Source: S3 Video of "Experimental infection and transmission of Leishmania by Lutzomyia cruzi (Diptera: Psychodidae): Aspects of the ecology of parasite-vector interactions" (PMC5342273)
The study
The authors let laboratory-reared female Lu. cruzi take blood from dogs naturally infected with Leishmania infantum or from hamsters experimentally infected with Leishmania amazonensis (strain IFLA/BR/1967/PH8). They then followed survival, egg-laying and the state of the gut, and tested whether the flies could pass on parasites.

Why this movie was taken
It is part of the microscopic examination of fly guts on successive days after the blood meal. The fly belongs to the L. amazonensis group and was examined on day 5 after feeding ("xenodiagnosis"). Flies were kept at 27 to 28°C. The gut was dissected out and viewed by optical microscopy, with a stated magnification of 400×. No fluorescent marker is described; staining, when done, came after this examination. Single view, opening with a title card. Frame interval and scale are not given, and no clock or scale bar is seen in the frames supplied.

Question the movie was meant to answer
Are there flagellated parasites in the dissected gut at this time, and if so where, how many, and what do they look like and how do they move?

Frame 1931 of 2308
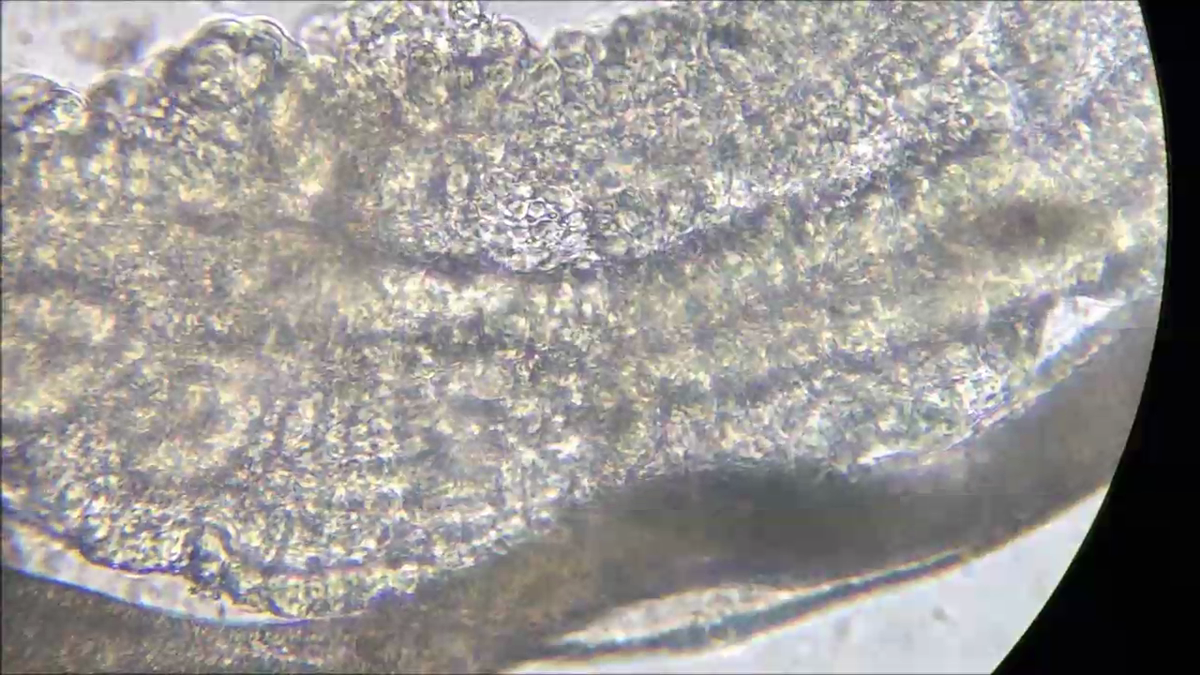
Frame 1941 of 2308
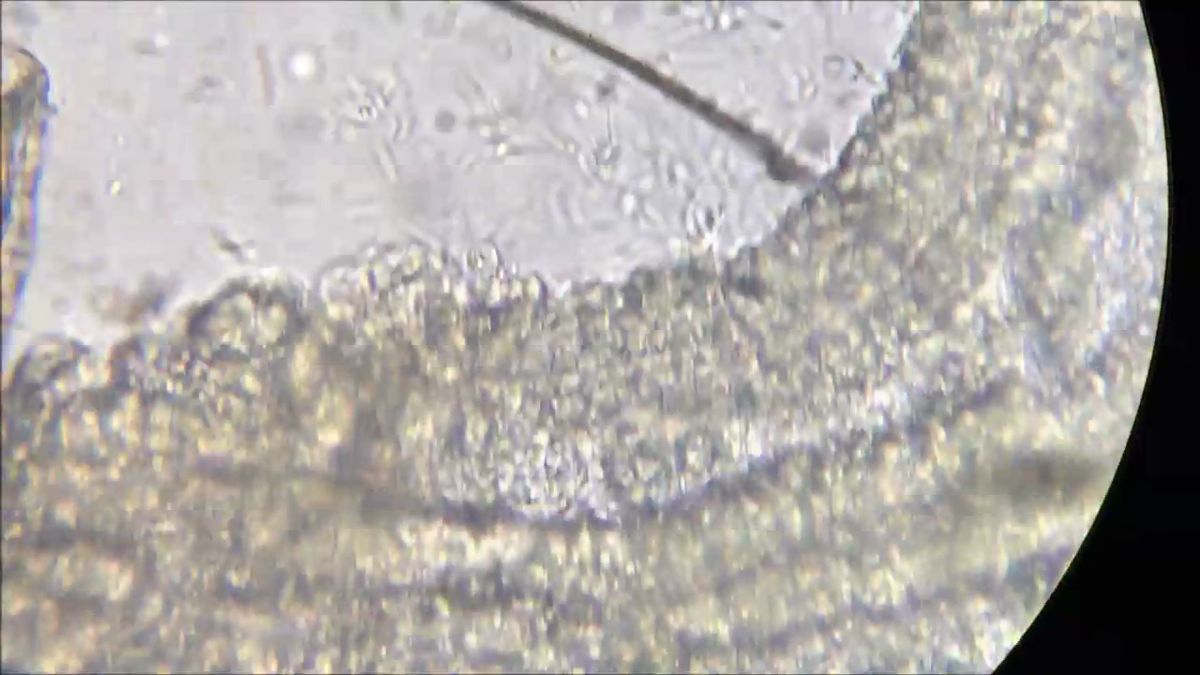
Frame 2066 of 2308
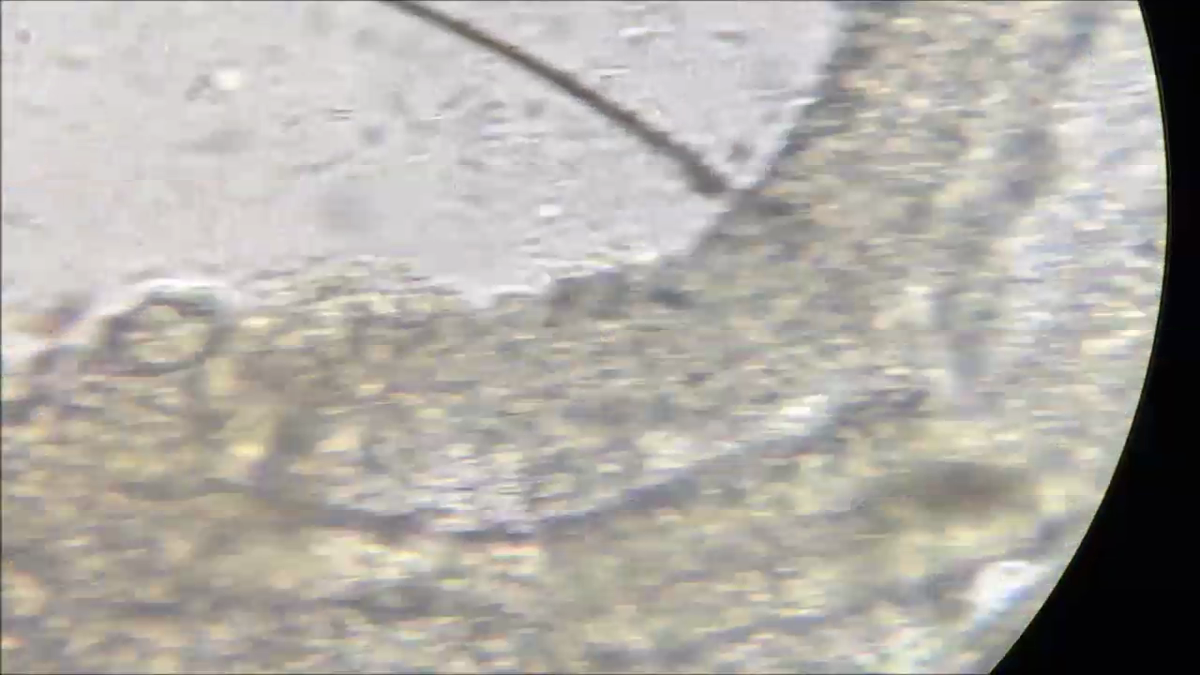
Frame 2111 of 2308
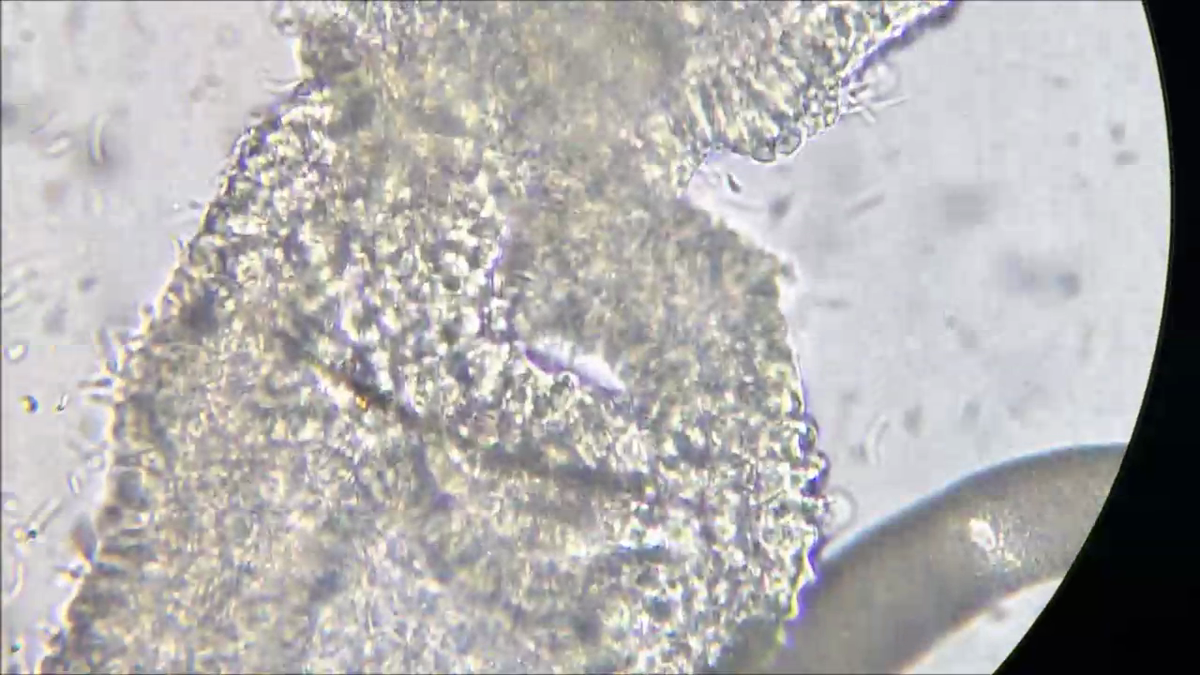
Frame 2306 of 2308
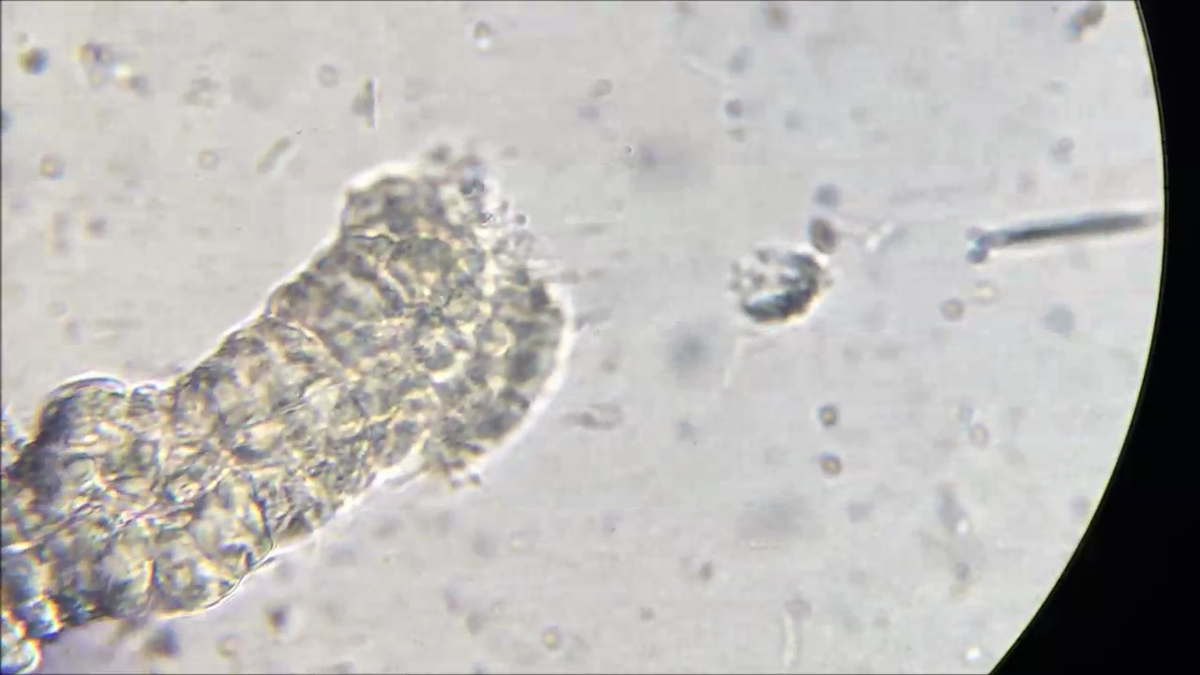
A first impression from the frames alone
Living slender cells are held at one end on the outer face of the midgut at several separate sites. Slender cells fan out from fixed bases on the gut's outer edge near the detached seta (1946-2006). A short bristly fringe lines the broad midgut's flank (2111-2126), and another tuft sits past the narrowing. Earlier notes recorded free ends moving while bases stayed put. Leishmania normally attaches to the luminal, microvillar side, so tethering to the outer face is unexpected. Inference: parasites spilled in dissection may stick by the flagellum to basal lamina or exposed muscle, cells may be caught halfway through small tears, or a few may already have been outside. Repetition at distant sites makes one single tear a less complete explanation. Dissection remains the default cause.

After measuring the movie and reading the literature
Parasites tethered in tufts outside dissected fly guts
In one dissected, infected sand fly gut, small tufts of live, waving parasites appear held by one end at a few spots on the gut's outer edge, probably because dissection damaged the gut or spilled them, though the cause was not tested.

What the claim most needs cannot be run here: undissected infected flies, clean guts given parasites, or electron microscopy. The cause is therefore untested, and everything below concerns one fly on day 5.

Leishmania normally holds the inner face of the gut, with its flagellum between microvilli, or the lining of the stomodeal valve. The first reader noticed slender cells held on the other face, the side that meets the body cavity.

Of four candidate sites, two are convincing. On the slimmer tube past the narrowing, five or six rods spring from one spot beside a clear bleb and are recognisable in ten frames shown between 2117 and 2205. Their tips change angle and length; variation is 13.5 grey levels against 1.6 at bare edge of the same tube, though the measured box includes the bleb. At the concave edge of the broad midgut, rods meet at one spot and swing in a polar kymograph, with variation 16.1 against 8.5 at bare edge and 11.1 in tissue. There one result went against the claim: the base varies as much as the rods (about 21 against 22), so its stillness rests on inspection. The flank and the tube's opposite side are only suggestive. Nothing convincing remains after about frame 2249.

The likeliest explanation is dissection. The drop is full of free parasites and free star-shaped clusters, and four early frames show little sign of tufts on edge beside free parasites. Cells may have adhered after spilling, which Leishmania can do on artificial surfaces by its flagellum, or been caught in small ruptures. Blebs lie beside one tuft, but blebs also occur without tufts, and I did not test the coincidence. No rip is visible, and a streak under the first fan varies no more than adjacent tissue. I cannot choose between adhesion and rupture.

Outer clusters appear in both other movies, but as clumps; neither shows a neat fan. In S1 one clump varies strongly beside a moving seta while another is nearly still; in S2 motion rests on inspection because the image shifts. Recurrence in three of three dissected flies fits dissection and also fits earlier escape, so it does not decide.

The paper cites this video for heavy infection and, in the passages read, does not mention outer tufts. Table 3 lists seven positive flies of fifteen on day 5. Binding assays I opened slit the gut first, and the passages read do not describe the outer face. The tufts are real at two sites; their best reading is an ordinary consequence of dissection.

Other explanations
1. The rods are tracheoles, setae or muscle strands: about 3%. Against: rod angles and lengths change while tissue is registered. For: fan s.d. at site 1 is only 1.45 times tissue s.d.; the streak under it may be a tracheole.
2. Free rosettes that settled on the edge: about 20%, inside the 45% adhesion share. For: similar free clusters in the field, and base s.d. not lower than rod s.d. at site 1. Against: the site 3 tuft moves with its tissue across 10 frames shown.
3. Parasites seen past a fold, or above or below the edge, so not truly on the outer face: about 7%. Single focal plane; not testable. Against: tips lie in open fluid outside a continuous outline.
4. Parasites already outside in the living fly: about 5%. For: several sites; outer clusters in 3 of 3 movies. Against: free parasites fill the drop and reviews describe Leishmania as confined to the digestive tract. Not testable without undissected flies.
5. Drift, focus or compression alone: unlikely at site 3 (bare edge 1.6), less securely at site 1, where focus change and banding contribute.

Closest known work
Nearest: PMC10734937 (passages read), review of trypanosomatid attachment. Same: cells anchored by one end; Leishmania attaches to artificial surfaces. Differs: plastic or glass, not outer gut face; stable attached forms are short and round.
PMC2935393 (passages read): promastigotes added to dissected midguts. Differs: gut cut open lengthwise; passages read say nothing of the outer face.
PMC12150580 (passages read): binding to dissected gut with Trichophoromyia and L. lainsoni; likewise opened.
PMC3533922 (passages read): life cycle confined to digestive tract; attachment to microvilli and valve cuticle.
PMC11322530 (passages read): the two adhesion types, microvilli and valve or pylorus.
PMC6447171 and PMC6964863 (search openings only): Phytomonas reaches bug hemolymph; in Blastocrithidia raabei hemolymph infection was refuted.
PMC9367110: no match to hemocoel or body cavity.
Left as new: only the description of tufts on the outer edge of a dissected gut, at 2 firm sites in 1 fly, with cause unknown.

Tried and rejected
Rods as setae or tracheoles: disfavoured. Still base by s.d. at site 1: came out against, base as variable as rods. Traffic through the streak under site 1: none detected, no positive control. Motion map of the early clips: failed, a requested frame was not kept, so bare edge there is by eye in four frames. Flank: too few frames. Tuft-bleb coincidence: not tested. Literature searches on outer face or hemocoel found no Leishmania report; title and abstract search only.

